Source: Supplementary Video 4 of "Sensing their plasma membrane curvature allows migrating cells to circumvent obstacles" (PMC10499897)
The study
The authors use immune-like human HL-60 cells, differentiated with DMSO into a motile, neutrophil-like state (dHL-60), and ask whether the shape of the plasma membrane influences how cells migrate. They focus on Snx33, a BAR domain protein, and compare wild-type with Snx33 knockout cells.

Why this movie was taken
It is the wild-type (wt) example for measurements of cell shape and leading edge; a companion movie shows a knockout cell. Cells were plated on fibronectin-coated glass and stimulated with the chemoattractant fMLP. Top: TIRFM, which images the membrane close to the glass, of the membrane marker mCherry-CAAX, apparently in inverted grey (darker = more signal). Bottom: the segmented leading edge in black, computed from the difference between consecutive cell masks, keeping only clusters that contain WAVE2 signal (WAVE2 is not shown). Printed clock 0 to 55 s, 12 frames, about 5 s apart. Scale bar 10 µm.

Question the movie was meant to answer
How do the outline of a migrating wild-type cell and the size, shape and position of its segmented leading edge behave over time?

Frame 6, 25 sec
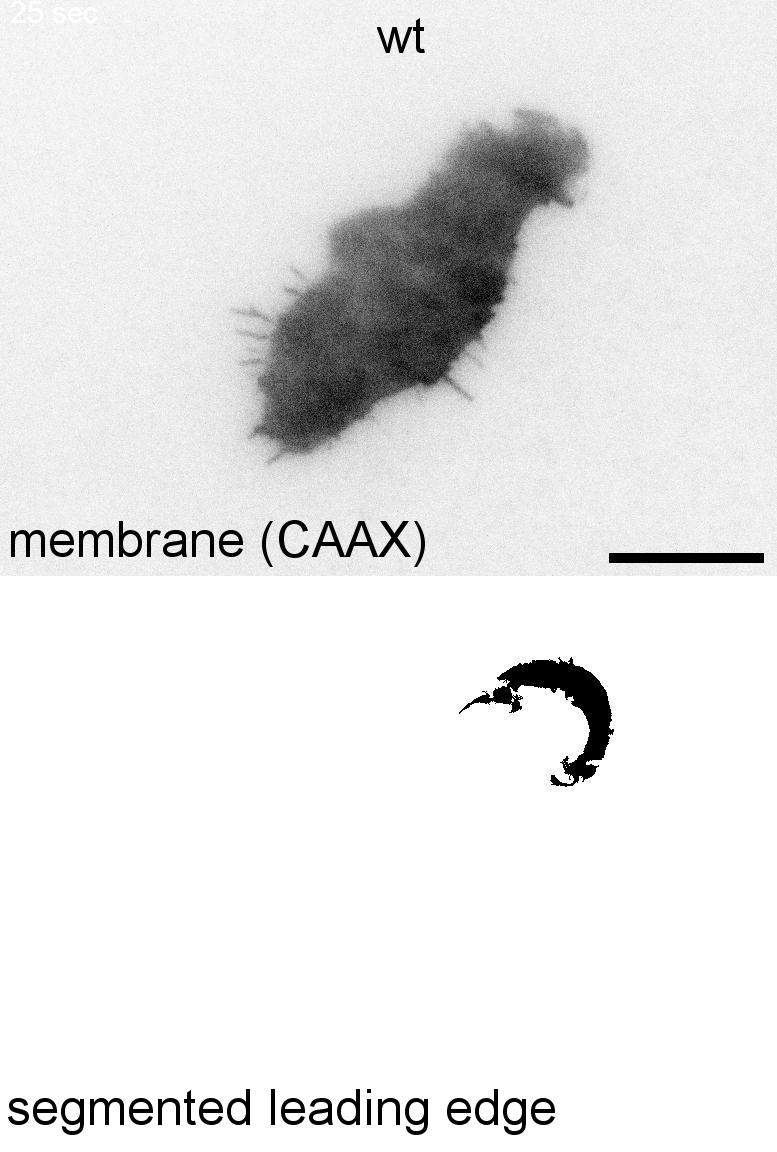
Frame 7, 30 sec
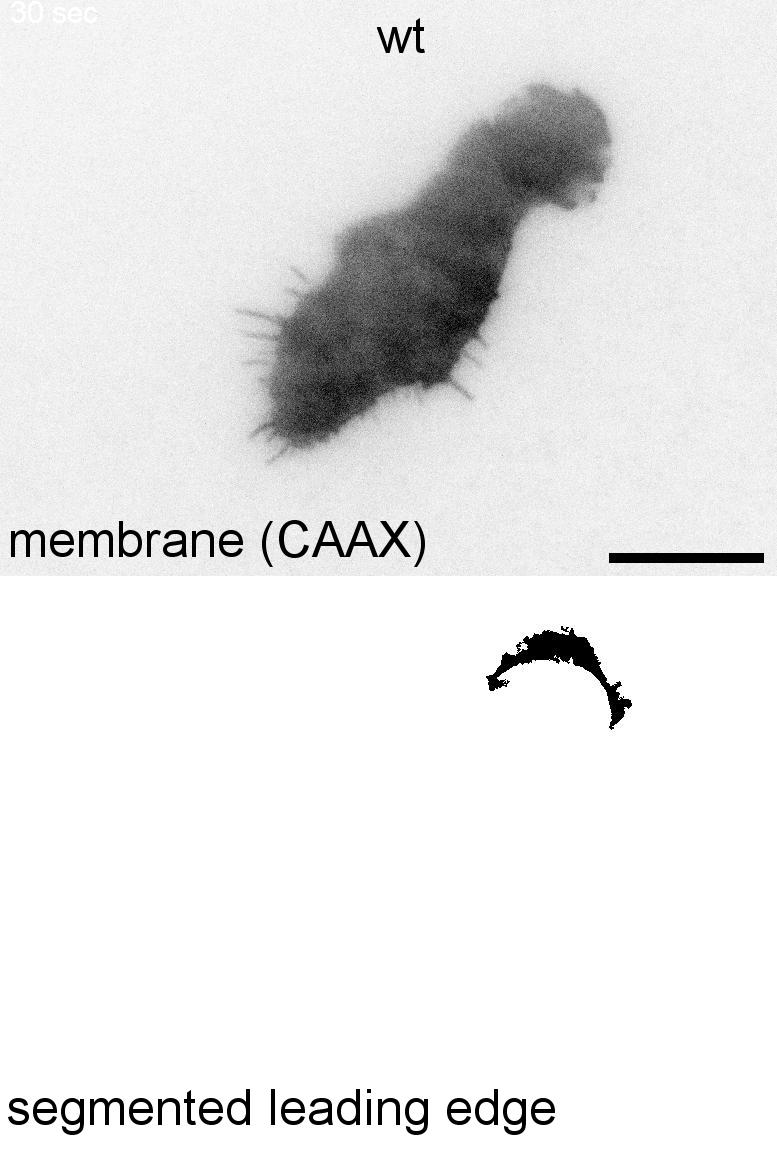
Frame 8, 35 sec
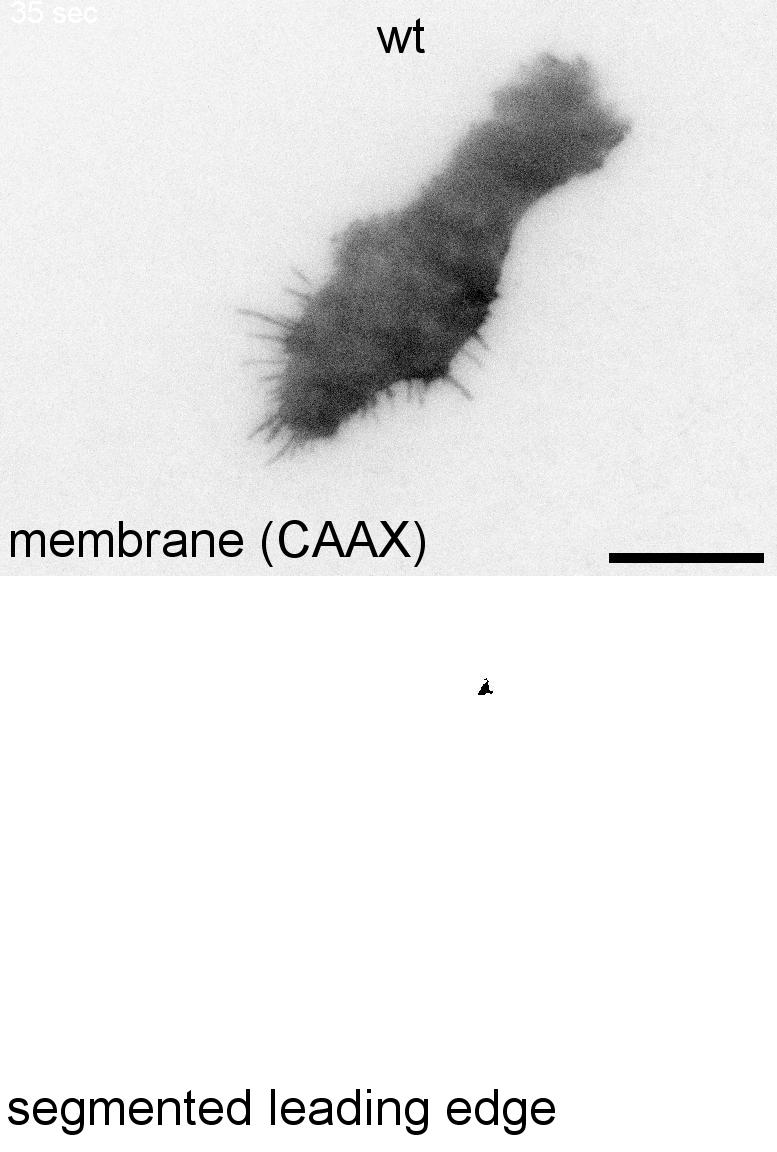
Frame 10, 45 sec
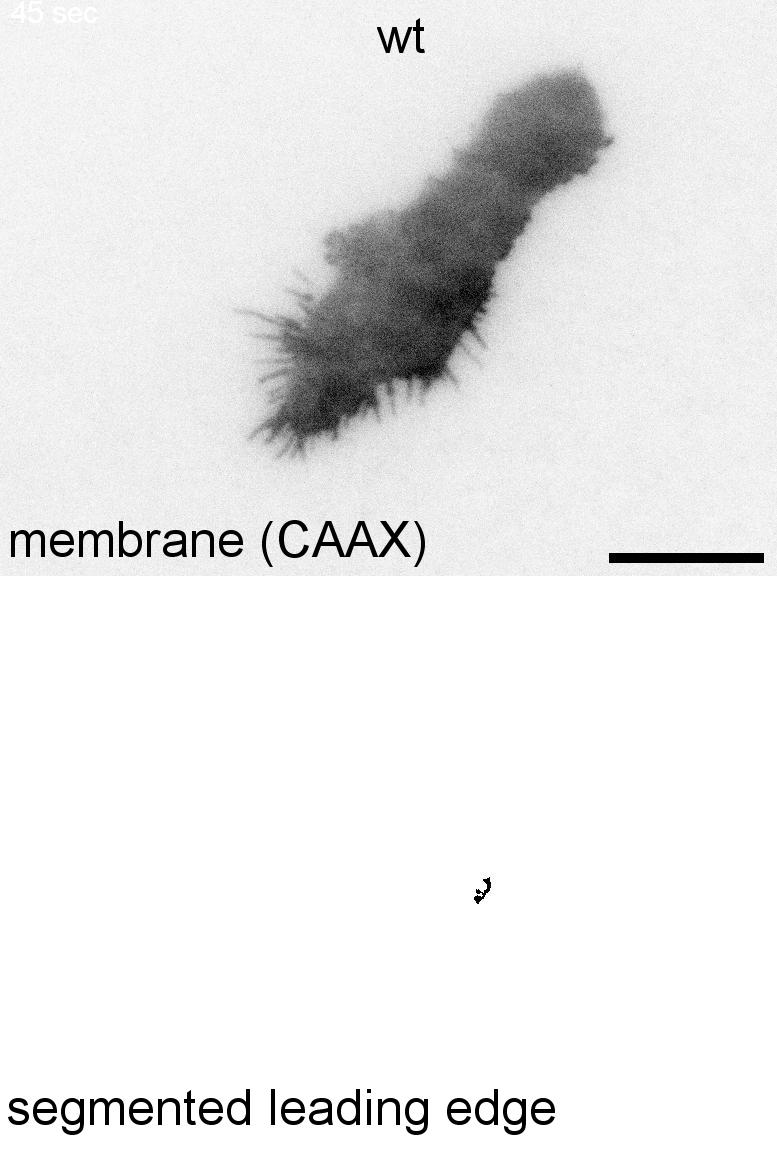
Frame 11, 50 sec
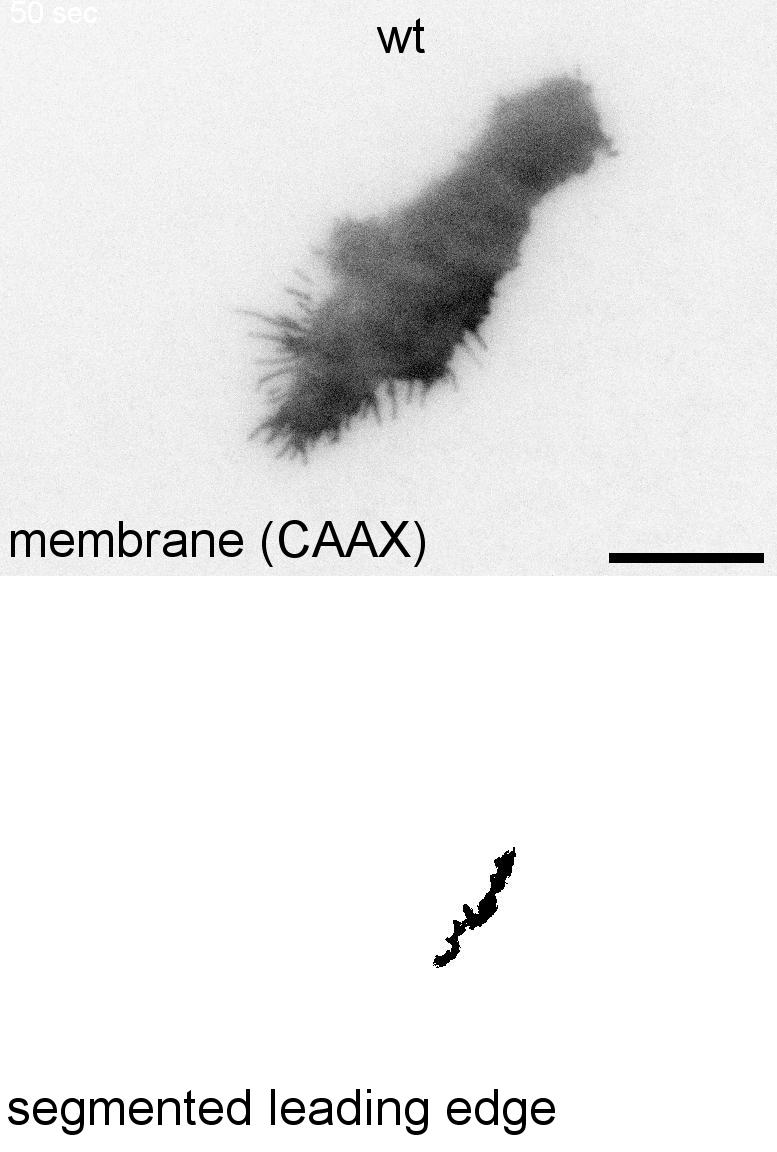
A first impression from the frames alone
Front fails abruptly when the cell is at its longest and the rear is still attached. Seen: the segmented edge falls from a broad crescent (30 sec) to one patch of about 1 µm (35 sec). The tip withdraws from 40 sec. The cell is then at its longest, just over 31 µm, and the rear tip has hardly moved. Known: membrane tension can limit actin assembly in neutrophils. Inference: the unreleased rear may turn advance into stretch, and the stretch may end the front. Local Rac inhibition, loss of front adhesion, or chance in a pulsing front would look the same. The nearly empty mask comes before the clear retraction, so loss of WAVE2-associated gain appears to be an early step.

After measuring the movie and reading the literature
A crawling cell's front stalls while fully stretched
In one filmed immune-like cell, the front stopped advancing within about five to ten seconds, near the cell's greatest length and with its tail almost still; whether the stretch caused the stop was not tested.

No test that could show why the front stopped was possible here: tension and WAVE2 are not shown, and there is one event in one wild-type cell. What follows is a checked observation with an open cause.

A migrating neutrophil-like cell must keep its front growing while its rear lets go. Here the front stops. Between 25 and 35 s the head gains 22 and then 14 um2 per 5 s; between 35 and 40 s it gains about 1 and loses about 7. This does not depend on the authors' WAVE2 filter. The cell is at or next to its longest, 31 to 33 um depending on threshold; its rear tip has advanced about 1.4 um, its head nearly 12.

The reader took the nearly empty mask at 35 s as preceding retraction. The mask printed at each time fits the gain to the NEXT frame (72% forward, at most 33% backward), clearly for large masks, less so for tiny ones. The empty mask and the tip's withdrawal then share the 35-40 s interval, and no WAVE2-first order can be drawn. One side of the head was already receding in 30-35 s.

Did stretch end the front? In HL-60 cells, stretching correlates with and slightly precedes weakening of competing fronts (PMC10150694), and tension limits actin through PLD2 and mTORC2. Against length alone, flank protrusions grew at 31.0-31.6 um, about the length at which the head had been advancing. But they grew strongly only 15-20 s later, after about 1 um of shortening, so slight relaxation could have mattered. A knockout cell reached 38 um with its front intact, but its rear moved 4 um, so it is not a clean counterexample. The footprint rose 13% while length rose 46%, so much of the elongation is narrowing.

A second front is unlikely as trigger, because flank gain rises after the stop. Head intensity stays level, against lifting off, though whole-cell signal falls 13%. An unlabelled obstacle cannot be excluded.

The best reading, about 60%, is spontaneous front loss and reorientation, matching the lower persistence the source paper reports for wild-type cells; local Rac inhibition is one known route. Stretch may contribute. The paper shows what appears to be this cell before the stop in Fig. 2a but I found no discussion of the event. 0 of 5 other movies clearly repeats it without contact. Aligning many collapses on length against front age would decide.

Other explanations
1. Stretch or tension from an unreleased rear ends the front (about 25% as main cause; a contributing role is more likely). FOR: stall at or next to peak length with the rear tip nearly still; in HL-60 cells stretch correlates with and slightly precedes weakening of competing fronts (PMC10150694); tension limits actin through PLD2/mTORC2; the knockout cell that kept its front moved its rear 4 um. AGAINST: flanks grew at 31.0-31.6 um, about the length at which the head still gained 14 um2; footprint nearly constant; the knockout front persisted to 38 um, though that genotype has higher tension. A local or adapting effect remains possible. Untested.
2. Competition from a second front (about 5%). AGAINST: flank gain was 0.7 um2 or less from 25 to 40 s and rose only after the head stopped.
3. Collision with an unlabelled cell or obstacle (about 5%). FOR: wt fronts collapse on contact; no bright field here. AGAINST: no dim neighbour at high contrast, but an unlabelled one would be invisible.
4. Loss of front adhesion or leaving the TIRF field (about 3%). FOR: total signal falls 13%. AGAINST: head intensity and outline persist.
5. Segmentation or WAVE2-filter artefact for the stop (about 2%). AGAINST: unfiltered outlines give the same stop. The claimed mask-first ORDER is most likely a labelling effect.

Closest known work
Nearest: PMC10150694 (opened by passages). HL-60 cells with two competing fronts in bifurcating channels: stretch correlates with falling Cdc42 activity and slightly precedes divergence of the fronts; the losing front stalls and retracts; it also argues tension must rise when a cell is stuck. Same cell line and stretch logic. Left as new: only the setting, a single front against a near-stationary rear on open glass, seen once with cause untested.
PMC4900667 (opened by passages): tension limits actin assembly through PLD2 and mTORC2 in neutrophils; tension was imposed, not produced by natural elongation.
PMC10553818 (opened by passages): local Rac inhibition destabilises HL-60 fronts and helps reorientation; optogenetic, not tied to length.
PMC13279283 (search abstract only): long-range mutual activation of Rac front and Rho back; fits front and rear waning together.
PMC3308728 (Houk 2012; not in the open collection): not read.
PMC10499897 (source, opened): Snx33 limits front persistence; wt cells turn more.

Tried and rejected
Backward-difference reading of the mask: rejected on the large masks, though at threshold 210 the 5 s mask (52% backward, 43% forward) and the tiny 35 s mask fit backward better. The first overlap run included caption text and was redone. WAVE2-first ordering: not testable, because the mask is a gain map and no WAVE2 channel is shown. Video 6 total length with tail jumps between frames and is not used; its falling patch count may include bleaching (mean body signal 59 to 39). The knockout cell as an attached-rear counterexample: withdrawn, since its rear tip moved about 4 um. Correlating length with collapse is meaningless with one event, since length and time rise together.

